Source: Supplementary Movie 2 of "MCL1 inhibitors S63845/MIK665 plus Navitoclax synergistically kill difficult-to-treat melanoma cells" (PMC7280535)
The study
The authors test drugs that inhibit pro-survival BCL2-family proteins, singly and in pairs, on melanoma cell lines and patient-derived lines in culture and in mouse xenografts.

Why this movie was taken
It is part of the IncuCyte live-cell imaging used to follow apoptosis and proliferation. Human SKMEL28 melanoma cells in a 96-well plate are treated with S63845 (MCL1 inhibitor) plus ABT-263 (navitoclax, BCL2/BCLXL/BCLW inhibitor); the methods give 0.625 µM for these assays. Companion movies show the vehicle (DMSO) and another drug pair. Single panel: grey is phase contrast; green is a Caspase 3/7 reagent added with the drugs, reporting active caspase 3/7, an apoptosis marker. Area covered by cells (confluency) was the proliferation readout. Images every 4 h for 48 h; the printed clock runs from 0d 0h 0m to 2d 0h 0m. Scale bar 400 µm; field 1.31 x 0.85 mm.

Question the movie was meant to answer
During two days with this drug pair, do caspase 3/7 signal, cell shape and cell coverage change or stay the same, and if they change, when and in what share of the cells?

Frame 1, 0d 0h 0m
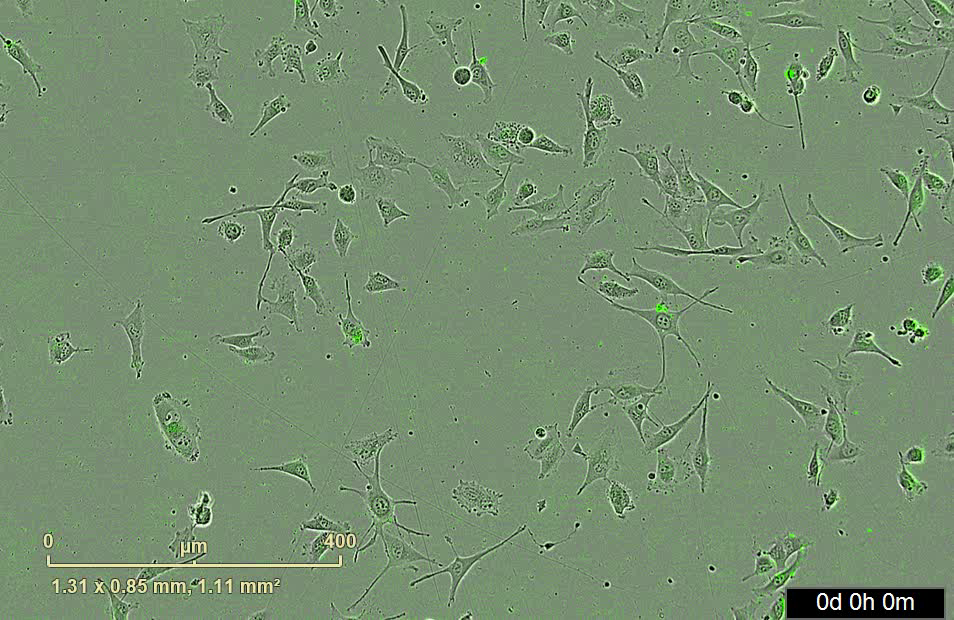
These SKMEL28 melanoma cells live or die according to the balance of BCL2-family proteins at their mitochondria. From other work, MCL1, BCLXL and BCL2 restrain BAX, BAK and their BH3-only activators. If that restraint fails, BAX and BAK permeabilise the outer membrane, cytochrome c escapes, and caspase 9 activates caspases 3 and 7. Because MCL1 and BCLXL can cover for each other, the drug pair tests whether these cells survive when S63845 blocks MCL1 while ABT-263 blocks BCL2, BCLXL and BCLW.

At the first scan most cells are still alive and attached. They are spread as spindles or branched, stellate shapes, many with clear nuclei and nucleoli, and their long processes show working adhesions and cytoskeleton. The culture is sparse, with open substrate left to grow into. Caspase 3/7 signal is strong in only a few places, including a shrunken, fragmented cluster and a spot beside the nucleus of one well-spread cell, which could be debris or an apoptotic fragment lying on it. Faint speckle over cells and bare substrate is probably background. A minority are round, and could be mitotic, loosely attached or dying; some others have knobbly, granular margins, perhaps early blebbing or handling stress. This low level of death is the baseline for what follows.

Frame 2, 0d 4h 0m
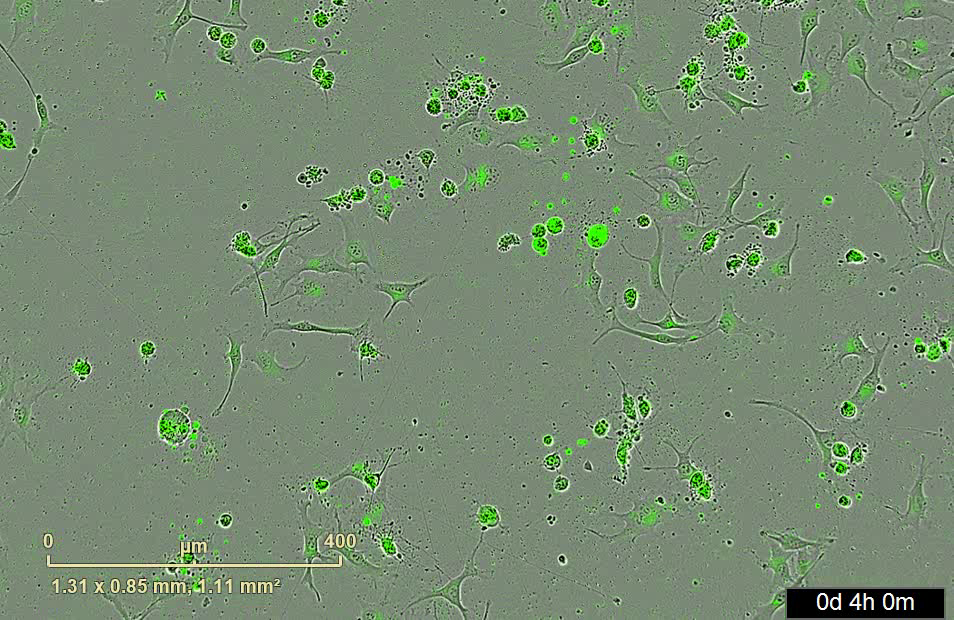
Within four hours many of the melanoma cells have entered apoptosis, about half by eye. They have pulled in their processes, rounded up and broken into clusters of blebs, and these bodies carry strong caspase 3/7 signal. The large granular cell lying alone on the left has followed this course, contracting into a blebbing, caspase-positive ball. Caspase cleavage of ROCK1, known from other work (PMC11139034), probably drives this actomyosin contraction and blebbing. One swollen, smooth, intensely labelled body may already have lost membrane integrity.

Such speed suggests mitochondria already primed with BH3-only proteins held by MCL1 and BCLXL, so that release lets BAX and BAK act without new gene expression. In the companion vehicle movie nearly all cells are still spread at this time, so the drugs, not handling, are the likely cause.

The response is uneven. Many neighbours remain spread with long processes. Some show weak central signal, but vehicle-treated cells show it just as strongly at four hours, so it does not mark early caspase activity. The area held by spread cells has fallen as dying cells shrink, leaving more bare, debris-strewn substrate.

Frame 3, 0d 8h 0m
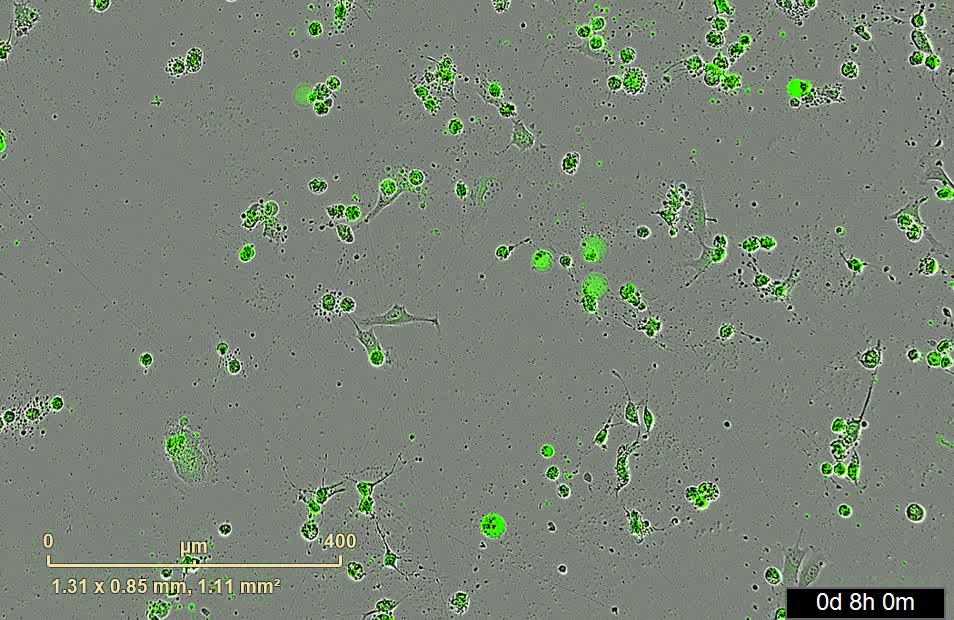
Apoptosis has now spread to most of the melanoma cells: by eye, well over three quarters are rounded or fragmented, and only about ten stay clearly spread. The unevenness at four hours was therefore largely a difference in timing. The group of spindle and stellate cells right of centre, mostly intact then, has mostly collapsed into blebbed, caspase 3/7-positive bodies trailing thin, beaded remnants of their processes, though at least two cells among them are still spread. Their weak central signal at four hours did not foretell this, because vehicle-treated cells, which live on, showed the same. Cells probably differ in BH3-only load or remaining pro-survival protein, so each crosses the BAX/BAK threshold at its own time.

Cells that died earlier are moving to a later stage. Several bodies are swollen and smooth with diffuse signal, and the large cell on the left has slumped from a ball into a flat, granular remnant. This suggests secondary necrosis, expected where no phagocytes clear corpses. The area held by spread cells has dropped sharply through shrinkage and probably detachment.

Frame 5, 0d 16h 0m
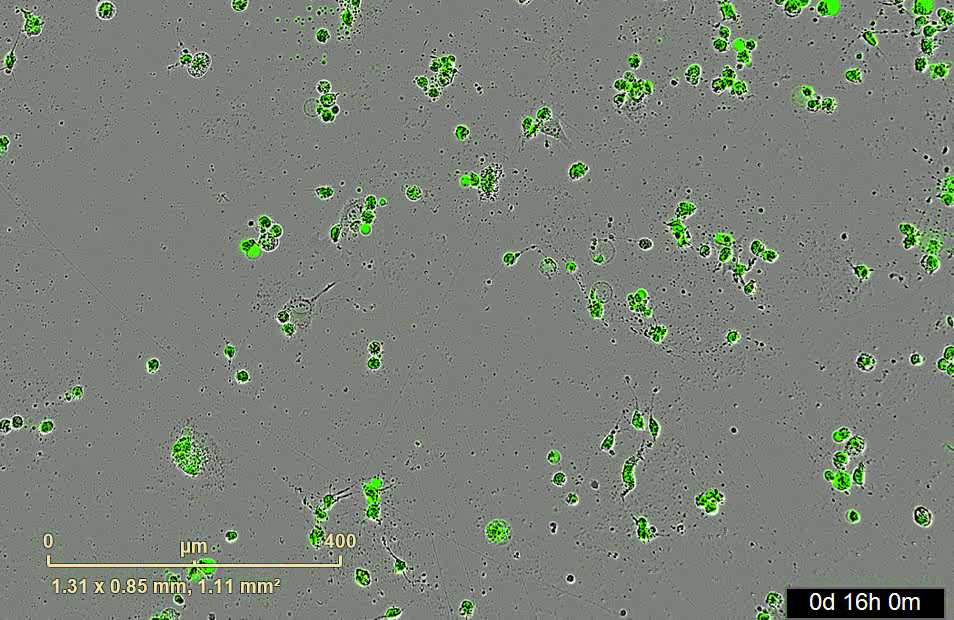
Most of the cells still spread at 8 h have now collapsed, so many late cells were slow to cross the BAX/BAK threshold rather than resistant, but about four remain. Two partly spread, granular cells left of centre, one in the upper centre and one beneath an upper-right cluster keep flat bodies or processes, each with labelled corpses clinging to it. In the right-central group, a spindle cell was extended and remodelling its shape at 12 h. By 16 h it has withdrawn among the caspase 3/7-positive bodies that already surrounded it, and no clearly new labelled body appears, so whether it has died is uncertain. The spread pair near the lower right corner is no longer in view; part of it may lie outside the visible area. No divisions are evident to offset the loss, and living coverage falls further, though more slowly because few spread cells remain.

Corpses are also breaking down. The swollen, smooth bodies near the centre lost most of their diffuse caspase signal by 12 h and are now pale, rounded ghosts; others are fading later. This strengthens the case for secondary necrosis: ruptured membranes probably release the labelled contents. Fading signal in these bodies therefore does not mean recovery, and the caspase 3/7 signal now undercounts the dead.

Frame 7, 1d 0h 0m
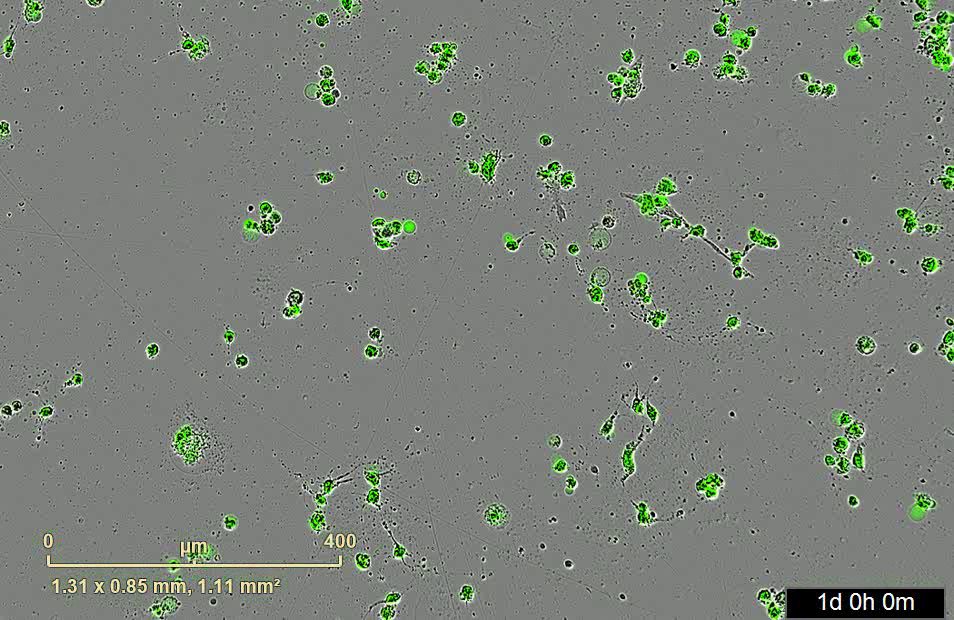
A few melanoma cells are outlasting the wave of apoptosis, moving beneath or beside corpses that stick to them. Left of centre, one partly spread cell does round up and bleb by 20 h after losing its long process. The flat granular cell above it behaves differently: by 20 h it is drawn taut between corpses and has shifted with them about 40 µm, then by 24 h it has contracted into a compact cluster where it cannot be told from the dead. The upper-centre cell is still spread at 20 h; by 24 h it and its attached corpses have shifted about 40 µm relative to the stationary bodies nearby, with a tapering piece trailing behind. Under the upper-right cluster, a pale cell with a clear nucleus and pointed processes shows at 20 h and contracts by 24 h. These displacements favour living, motile cells carrying labelled corpses, although passive tethering is possible.

In the right-central group, a taut strand lengthens among the corpses, and labelled bodies shift tens of micrometres along it, so the spindle cell there probably survived its retraction.

Death also continues. Near the lower right corner, a round cell with little signal at 16 h turned caspase-positive and blebbed, then swelled a smooth, diffusely labelled balloon within eight hours. Other swollen corpses keep losing signal, fitting continued leakage. No division is evident, and living coverage is very low.

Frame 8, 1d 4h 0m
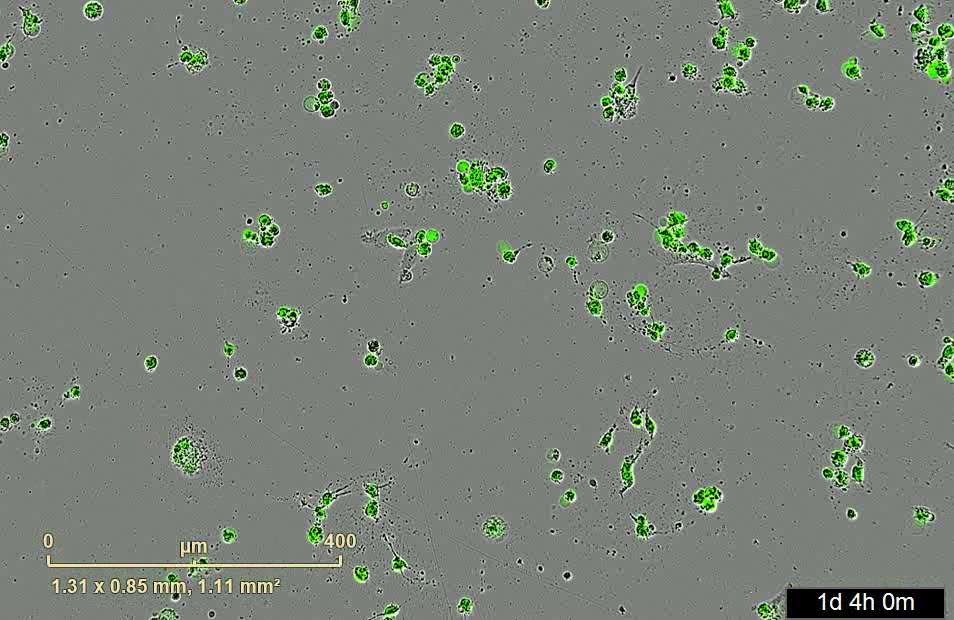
A few melanoma cells have probably survived the drug pair, hidden beneath the corpses. Left of centre, a thin, pale cell with broad processes now extends from the cluster in which the flat granular cell had contracted at 24 h. The labelled oval on it could be an adherent corpse or its own caspase-positive nucleus, so its survival is not assured. In the right-central group, the taut strand has given way to a thin sheet with long processes, and the labelled bodies along it have bunched together. This favours a living cell pulling them over passive tethering.

The upper-centre cluster with a tapering tail has travelled about 75 µm in four hours and joined the cluster to its left, while isolated corpses nearby stayed in place. Drift cannot explain that, so a motile cell probably carried its corpses there. The upper-right cluster now puts out a long tapering process, and a pale sheet spreads from a corpse at the lower right corner, so each may also hide a living cell.

Such cells may have few BH3-only activators, or little BAX and BAK. Most others remain corpses, and the balloon near the lower right corner has vanished, fitting rupture.

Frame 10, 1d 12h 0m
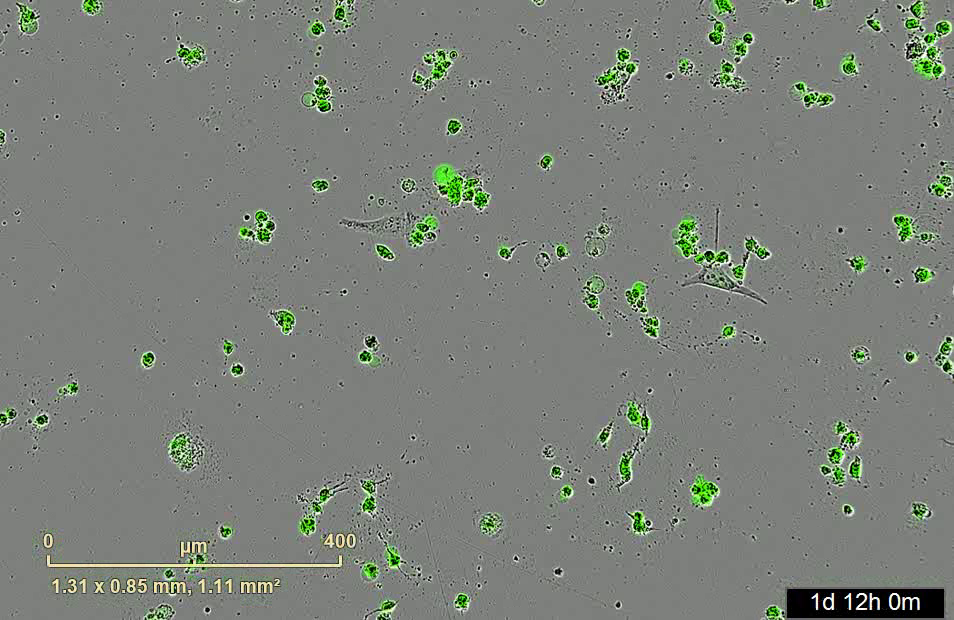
Two melanoma cells have clearly survived 36 h of the drug pair, against roughly a hundred corpses, so resistance is real but rare. In the right-central group, a cell hidden among bunched corpses at 32 h has spread into a broad body with tapering processes, a clear nucleus and no strong caspase 3/7 signal of its own; dead neighbours still cling to its edge. The survivor left of centre has elongated and separated from the labelled oval, which now lies apart, so that oval was an adherent corpse rather than its nucleus. Both cells retain working adhesions and cytoskeleton, probably because their mitochondria never crossed the BAX/BAK threshold.

Elsewhere the fate of hidden cells stays open. The granular cluster at upper right of centre draws in its long tapering process after 32 h but keeps a taut, curved edge, and its caspase signal does not rise; a living cell that has retracted fits as well as a dying one. In the cluster near upper centre, a smooth labelled balloon has enlarged since 28 h, fitting secondary necrosis of one of its corpses. No division is evident, so the survivors are remodelling rather than repopulating the substrate.

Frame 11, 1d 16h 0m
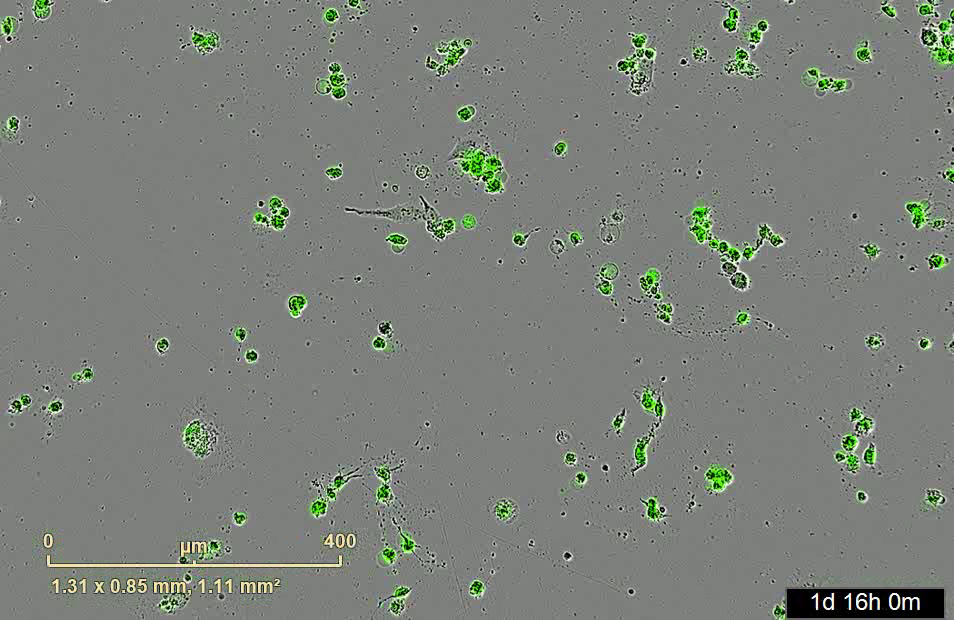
The right-central survivor has rounded up at 40 h. The broad cell spread there at 36 h has withdrawn its processes, and two unequal, granular round bodies, about 20 and 25 µm across, now sit in its place. Their caspase 3/7 signal is far below that of the corpses beside them and no stronger than in the spread cell four hours earlier, so the movie does not show caspase activation here. Mitotic rounding or a just-divided, unequal pair is possible, as are simple retraction and the start of a late apoptosis; rising signal or respreading should decide.

The survivor left of centre stays adherent and active, putting out a new pointed process toward the neighbouring corpses; a smooth labelled balloon has separated from that cluster.

In the upper-centre cluster, the large balloon has lost its strong signal, fitting rupture, while a thin, spiky sheet now protrudes from the edge, probably another living cell hidden among the corpses. Under the upper-right cluster, a pale sheet with a straight, taut edge shows beside the corpses, so a cell there may be alive too. Most other corpses change little, so the wave of death is essentially complete, with no clear regrowth.

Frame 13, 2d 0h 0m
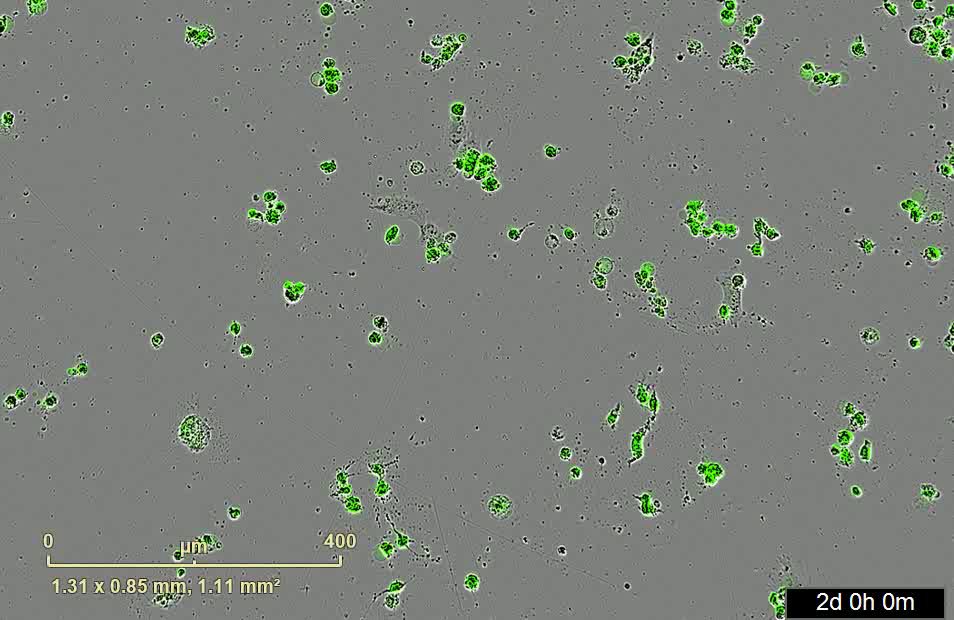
About three melanoma cells probably remain alive after 48 h, a few percent of the population. The right-central cell appears to have respread: at 44 h a single flattened, granular body about 40 µm across occupies the place of the larger round one, and by 48 h a thin sheet with concave, tensioned edges extends from there to a labelled corpse, without strong caspase 3/7 signal of its own. A small round body with little signal sits at its other end. The rounding was therefore probably reversible, as in a stalled or failed mitosis or transient retraction; I see no spread daughter pair, but four-hour gaps leave the identity inferred.

In the upper-centre cluster, the spiky sheet extended into a distinct cell by 44 h and at 48 h forms a thin, granular strip reaching a formerly separate corpse, supporting a hidden survivor. The survivor left of centre has changed from a spindle to a flat, pale, granular sheet, so it may be migrating, losing tension or failing. The upper-right cluster puts out a pointed process again, so a fourth cell may live there.

These cells probably keep BAX and BAK below threshold, or the drugs' effect is waning. Corpses still dominate, and coverage has not recovered.

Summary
Melanoma cells survive while MCL1, BCLXL and BCL2 restrain BAX and BAK. From other work, blocking these proteins together depolarises mitochondria and activates caspases in melanoma lines (PMC10970841). At 0 h most cells were spread, with little caspase signal. By 4 h about half had retracted, blebbed and become caspase-positive. By 8 h well over three quarters had, and by 16 h nearly all. This speed suggests mitochondria already primed for death, and the staggered collapse suggests that cells differ in their distance from the BAX/BAK threshold. From 4 to 8 h some corpses swelled into smooth, labelled balloons, many of which later faded to ghosts or vanished, fitting secondary necrosis without phagocytes. At 16 to 24 h about four cells were still partly spread, and some of them shifted tens of micrometres with corpses attached before contracting out of sight. From 28 h a few living cells emerged from among corpses, and two were clearly spread at 36 h. One rounded at 40 h without a rise in caspase signal and apparently respread by 48 h. By then, the two or three probable survivors were thin and granular, so their long-term viability is uncertain. I saw no clear division.

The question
All three readouts change, and the movie shows this clearly. Caspase 3/7 signal and rounding or blebbing appear in about half of cells by 4 h, over three quarters by 8 h and nearly all by 16 h, by eye. Coverage by spread, living cells falls steeply between 0 and 8 h, then more slowly, and does not recover by 48 h; a mask that counts corpses and debris would understate this. Later signal fades in some corpses, so it undercounts deaths. The 0, 4, 8 and 16 h frames show the wave; 36 and 48 h show a few percent surviving. In the companion vehicle movie, cells stay spread, coverage roughly triples to near confluence by 48 h, and only scattered bodies are strongly caspase-positive, so the drug treatment is the likely cause. The companion movie of S63845 with A-133 shows a similar early wave. Synergy still needs single-drug controls; in four melanoma lines elsewhere, each drug alone did little and the pair acted far more than additively (PMC10970841).

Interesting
First, rare cells outlast the drug pair. They may have low BH3-only load, little BAX or BAK, or compensating BCL2A1, or the drugs may be waning. Survival to 36 h is fairly certain, the cause unknown. Re-dosing, washout and regrowth, BH3 profiling and single-cell protein measurements would separate these.

Second, one survivor apparently rounded at 40 h and respread by 48 h. This could be a failed mitosis or reversible retraction; recovery after sublethal caspase activity is known in other cells as anastasis (PMC5655817), but its signal stayed low here. My confidence is moderate, because four-hour gaps leave its identity inferred. Imaging every few minutes with a nuclear marker and a FRET caspase sensor would test it.

Third, corpses bunch around survivors and move with them, one cluster by about 75 µm between 24 and 28 h while isolated corpses nearby stayed still. Adhesion and traction are likely; attempted engulfment is a guess. Membrane-labelled survivors, pH-sensitive corpse dye and annexin V blocking of phosphatidylserine could distinguish these, while also testing whether attached corpses inflate caspase scores for living cells.

